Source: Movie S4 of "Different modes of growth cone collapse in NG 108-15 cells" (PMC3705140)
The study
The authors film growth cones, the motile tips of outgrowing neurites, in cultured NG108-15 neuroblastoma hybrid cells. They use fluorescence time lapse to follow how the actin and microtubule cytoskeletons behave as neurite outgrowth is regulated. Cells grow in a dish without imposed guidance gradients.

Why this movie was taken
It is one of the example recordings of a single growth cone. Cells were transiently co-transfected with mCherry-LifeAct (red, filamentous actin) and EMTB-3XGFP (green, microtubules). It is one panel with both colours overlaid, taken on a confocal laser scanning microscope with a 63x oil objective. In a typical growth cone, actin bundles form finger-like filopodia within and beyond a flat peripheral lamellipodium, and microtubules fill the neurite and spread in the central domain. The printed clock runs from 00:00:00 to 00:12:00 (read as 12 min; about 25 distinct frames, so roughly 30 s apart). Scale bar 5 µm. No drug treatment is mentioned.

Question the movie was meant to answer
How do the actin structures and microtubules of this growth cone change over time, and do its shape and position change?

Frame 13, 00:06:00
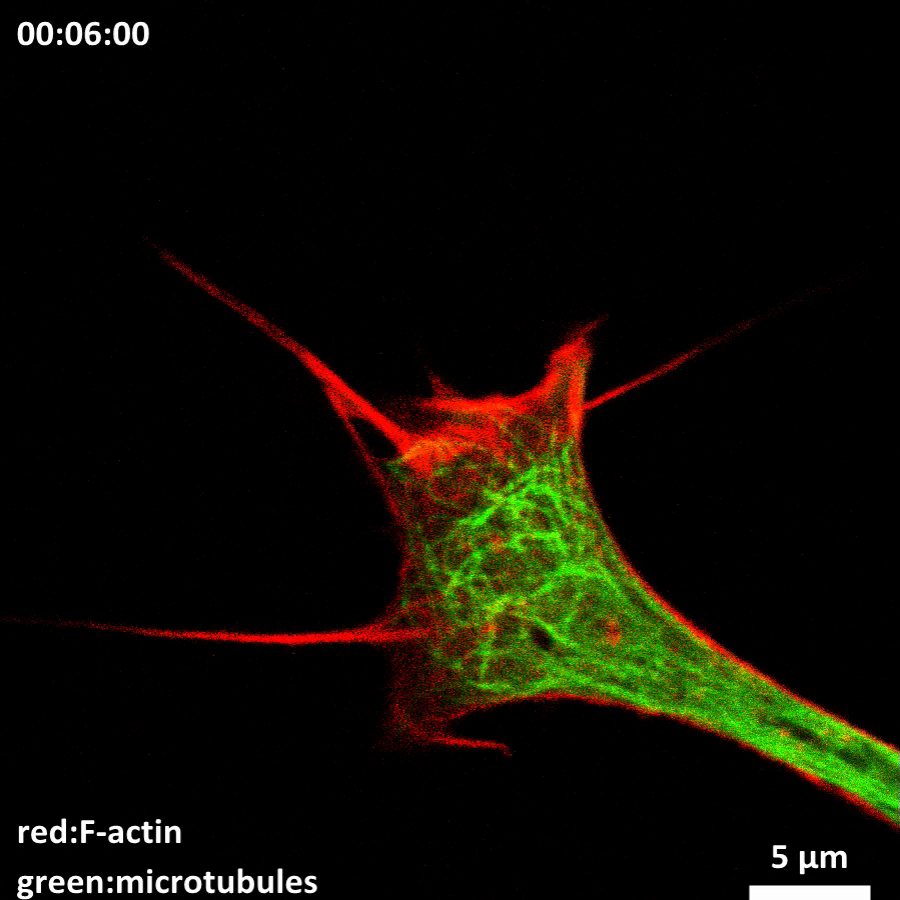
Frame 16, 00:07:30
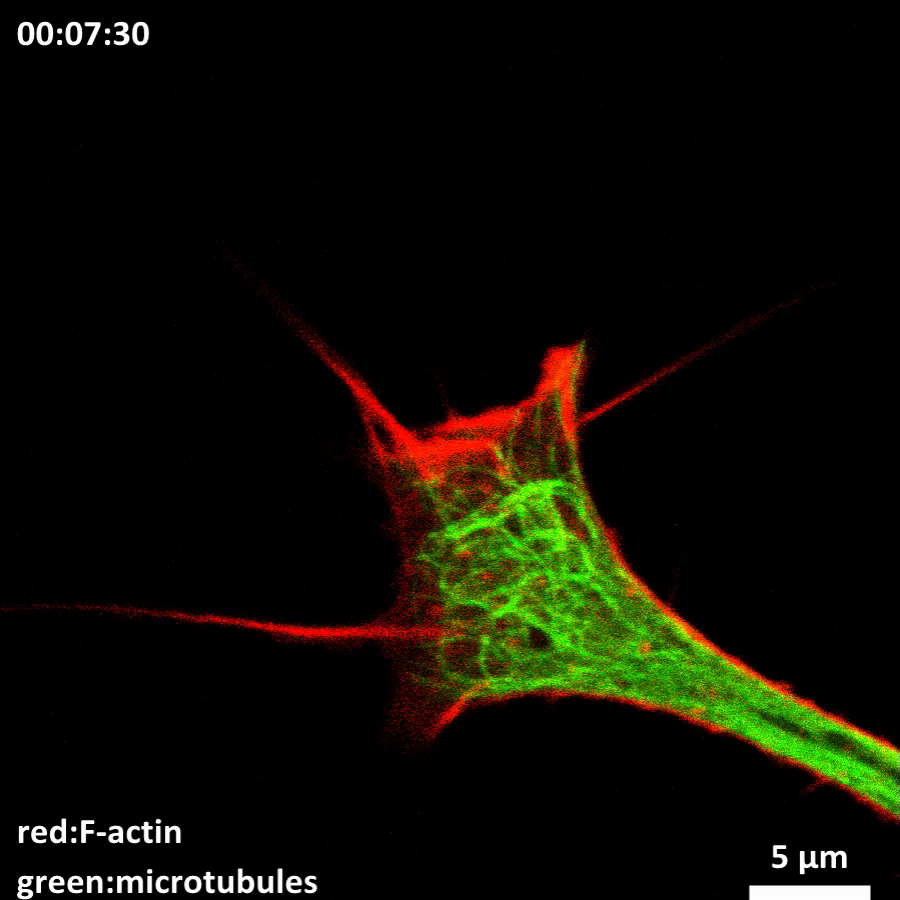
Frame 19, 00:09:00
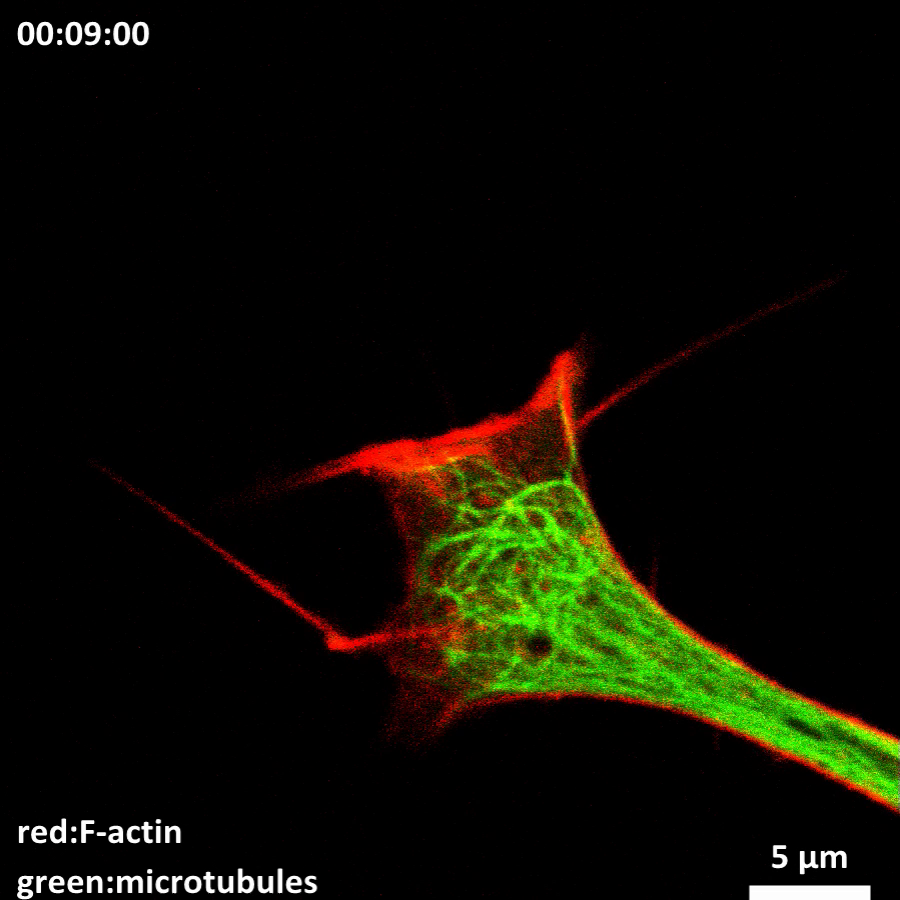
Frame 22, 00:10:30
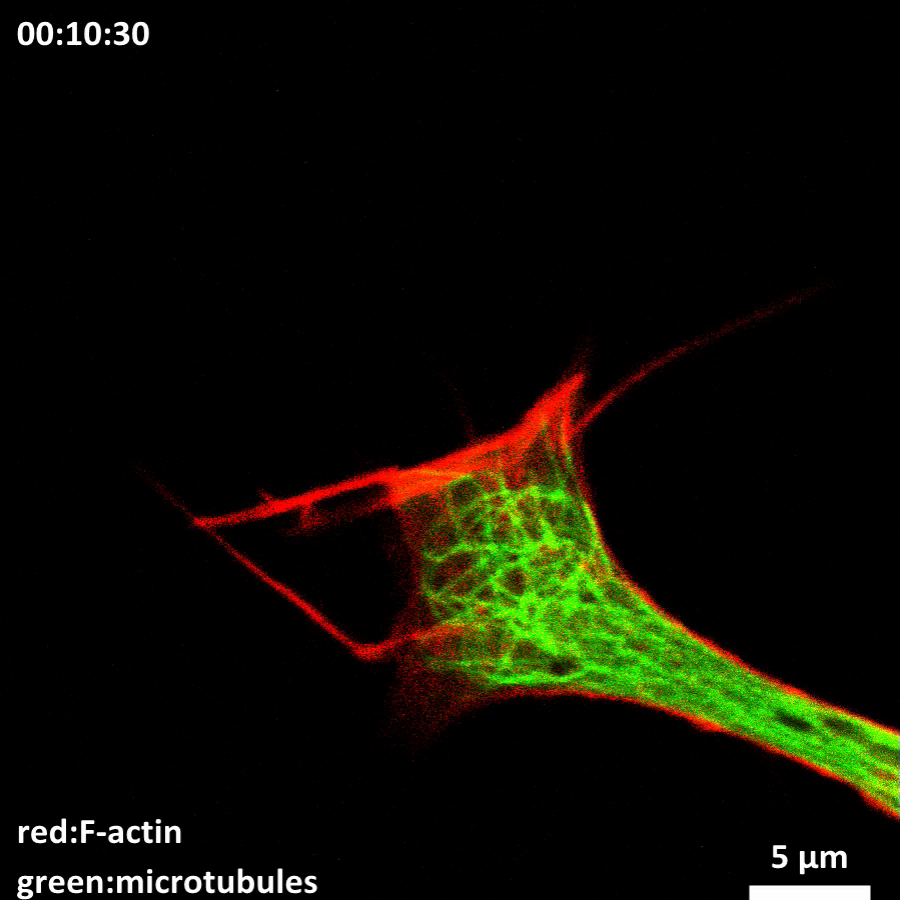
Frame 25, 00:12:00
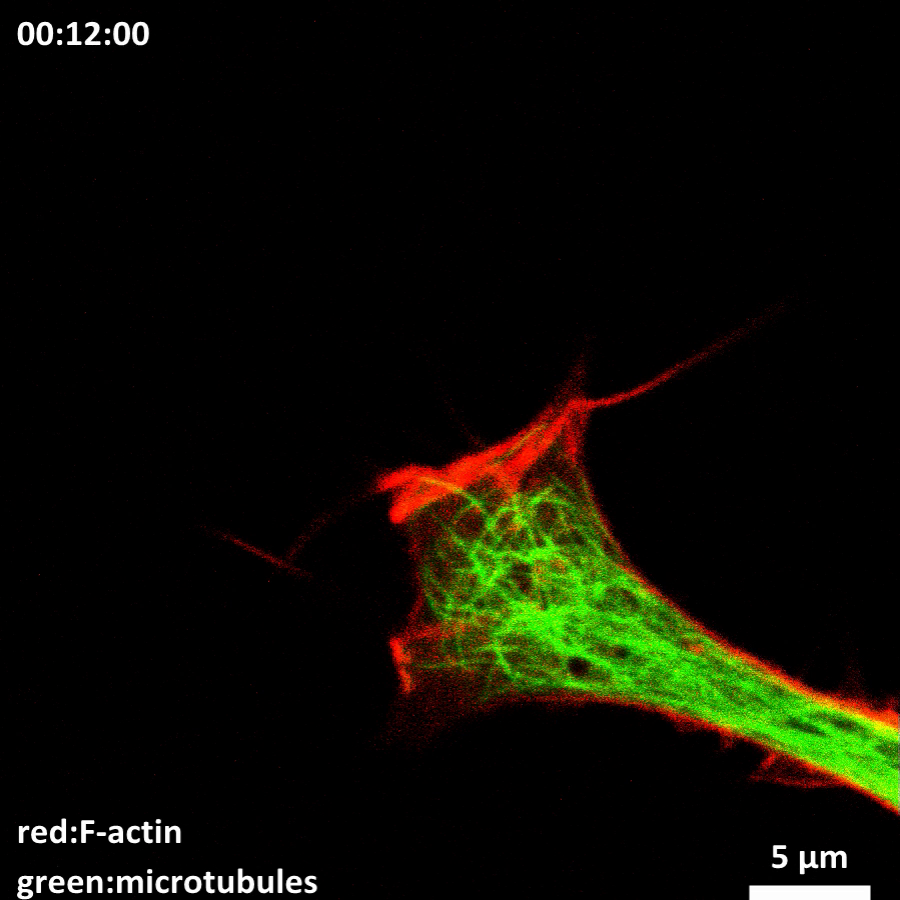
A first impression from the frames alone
A side veil on the basal filopodium is followed by a sharp kink that slides toward the cone. Seen: a thin LifeAct veil spreads along one side of this filopodium from frame 14 and narrows by frame 16. A bend appears in the same stretch at frame 17 and is sharp, with concentrated LifeAct, by frame 18. The vertex then moves toward the cone until frame 23 while the outer limb stays nearly straight. Established: filopodia can buckle under compression, and bundles can bend where their crosslinking changes. Inference: the veil may mark a locally remodelled, softer stretch that becomes a hinge carried rearward by actin flow. A fixed adhesion alone would not travel. The sequence veil, hinge, breakage at one site is not explained by the background.

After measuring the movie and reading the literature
Filopodium kink is real; veil link unproven
In one finger-like projection of one nerve-cell growth tip, a sharp fold forms and moves toward the cell at about 0.9 µm per minute, but a slight bend was measurable before the thin side sheet appeared, so the sheet is not shown to decide where the fold forms.

The link between veil and kink could not be tested directly: there is one such event, at 30 s intervals, in one plane, with no marker of bundle weakening. The test of whether the hinge moves with the filaments was inconclusive.

The sequence itself is real. In one basal filopodium of a collapsing growth cone, a faint LifeAct sheet appears on the lower side in frame 14 and shrinks by frame 16 (2.51 to 1.08 µm²). A bend is clear at frame 17, and by frame 18 it is a kink of about 51 degrees with a bright, partly saturated vertex. The vertex moves toward the cone at 0.88 µm/min while the outer limb stays straight to about 0.13 µm. After frame 23 the limb separates near the vertex.

The order veil, softening, hinge is not established. A shallow bend is measurable in all four frames before the veil (10-13): turn 5.4-8.2 degrees, against at most 3.4 in frames 1-9. Of three side-sheet episodes on this filopodium, two had no sharp kink at that site, though follow-up of the last was short. Of three kinks with a visible start, one here follows a free veil, one in S5 lies near a web edge, and one in S5 has no visible veil.

Several results favour a link. The kink lies in the stretch the veil occupied; the veil edge moved at a similar speed. The early bend stayed put in frames 11-13 and its peak stepped toward the kink site as the veil appeared. A second filopodium shows sheet, node and mild bend in turn, by eye only.

The best reading, about 65%, is fold collapse with an incidental veil. Inward actin flow carrying the hinge is inference. Travel is not universal: the S5 basal kink stays nearly in place. Some movement in z is plausible, as the paper reports for S5.

The source paper already reports the kink: filopodia of this cone kink and fold, folded filopodia are straight segments linked at one point, and gelsolin severing with myosin contraction is proposed (Fig. 4c). Later work in hippocampal growth cones placed bends, kinks and breakage at a movable cofilin-fascin hinge. What is left is a veil before one kink, which I did not find in the passages read. Counting veils and kinks in z-stacks at 1-2 s intervals would settle it.

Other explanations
1) The veil marks or causes the stretch that becomes the hinge. For: the kink (x 313-324) lies within the stretch the veil occupied; veil and kink move at similar speed; sheet then node then mild bend in the upper-left filopodium; web-edge bend in S5. Against: bend measurable before the veil, 2 of 3 sheet episodes with no sharp kink, 1 S5 kink with no visible veil. About 15%.

2) Compression buckling or torsion as the main trigger, as known for filopodia. For: gradual curvature before the kink. Against: straight limbs with a point hinge rather than a coil. About 10%; it may act together with local weakening.

3) Out-of-plane movement or projection alone. For: single-plane confocal; the Fig. 6 caption says the S5 basal filopodium bends into z, and it shortens and reappears swung to the other side; here the limb swings about 35 degrees between frames 17 and 18. Against: both limbs and the vertex stay continuous through frames 18-23 and the vertex moves steadily. About 5%; some z component is likely.

4) Pulling by the neighbouring filopodium. Against: contact is seen from frame 19-20, after the kink. It may contribute to detachment. About 3%.

5) Draping over a fixed adhesion or object. Against: the vertex travels about 2.2 µm. In S5 the basal kink stays nearly in place, so this is not excluded there. About 2%.

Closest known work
Nearest: PMC3705140 (source, opened): same kink with straight segments, same movie. Left over: a side veil before the kink and the vertex speed, not found in the passages read.

PMC9068697 (opened, passages): hippocampal growth cones. Filopodia kink, bend and break at the transition between a cofilin-rich base and a fascin-rich tip, a tunable hinge point that can move, located from 2.6 µm behind the veil to 2 µm beyond it; a tomogram shows a roughly 90 degree kink thought to be severing. Same: sharp hinge near the base, then breaking. Differs: cell type, marker, hinge about 3 µm out at first, and no side veil before the kink in the passages read.

PMC8960877 (opened, passages): twisting and helical buckling of filopodial actin with flow toward the cell body. Differs: coils and sweeping rather than one point hinge.

PMC2639383 (search abstract only): Arp2/3 puncta in filopodia, a possible source of side sheets. PMC3605414 (search abstract only): theory of filopodium stability.

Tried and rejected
Two-segment fits before frame 17 were dominated by the base flare and tied bundles, so I replaced them with fixed-window slopes and sag. The start of the early bend at frame 10 may still be affected by changes in that flare. Tracking of limb texture and of the inner bundle end, to show that the hinge is a material point, was inconclusive. The visible outer limb shortens from about 13.3 to 11.3 µm, with one low reading of 11.5 in frame 19; its tip fades, so this cannot separate shortening from a hinge sliding along the bundle. The cone-edge measure above the filopodium is invalid in frames 18-23, where the folded limb crosses those rows. Drift estimated from the neurite shaft is near zero in x but reaches about 22 px in y; it does not explain a relative bend. S5 distances were not calibrated.

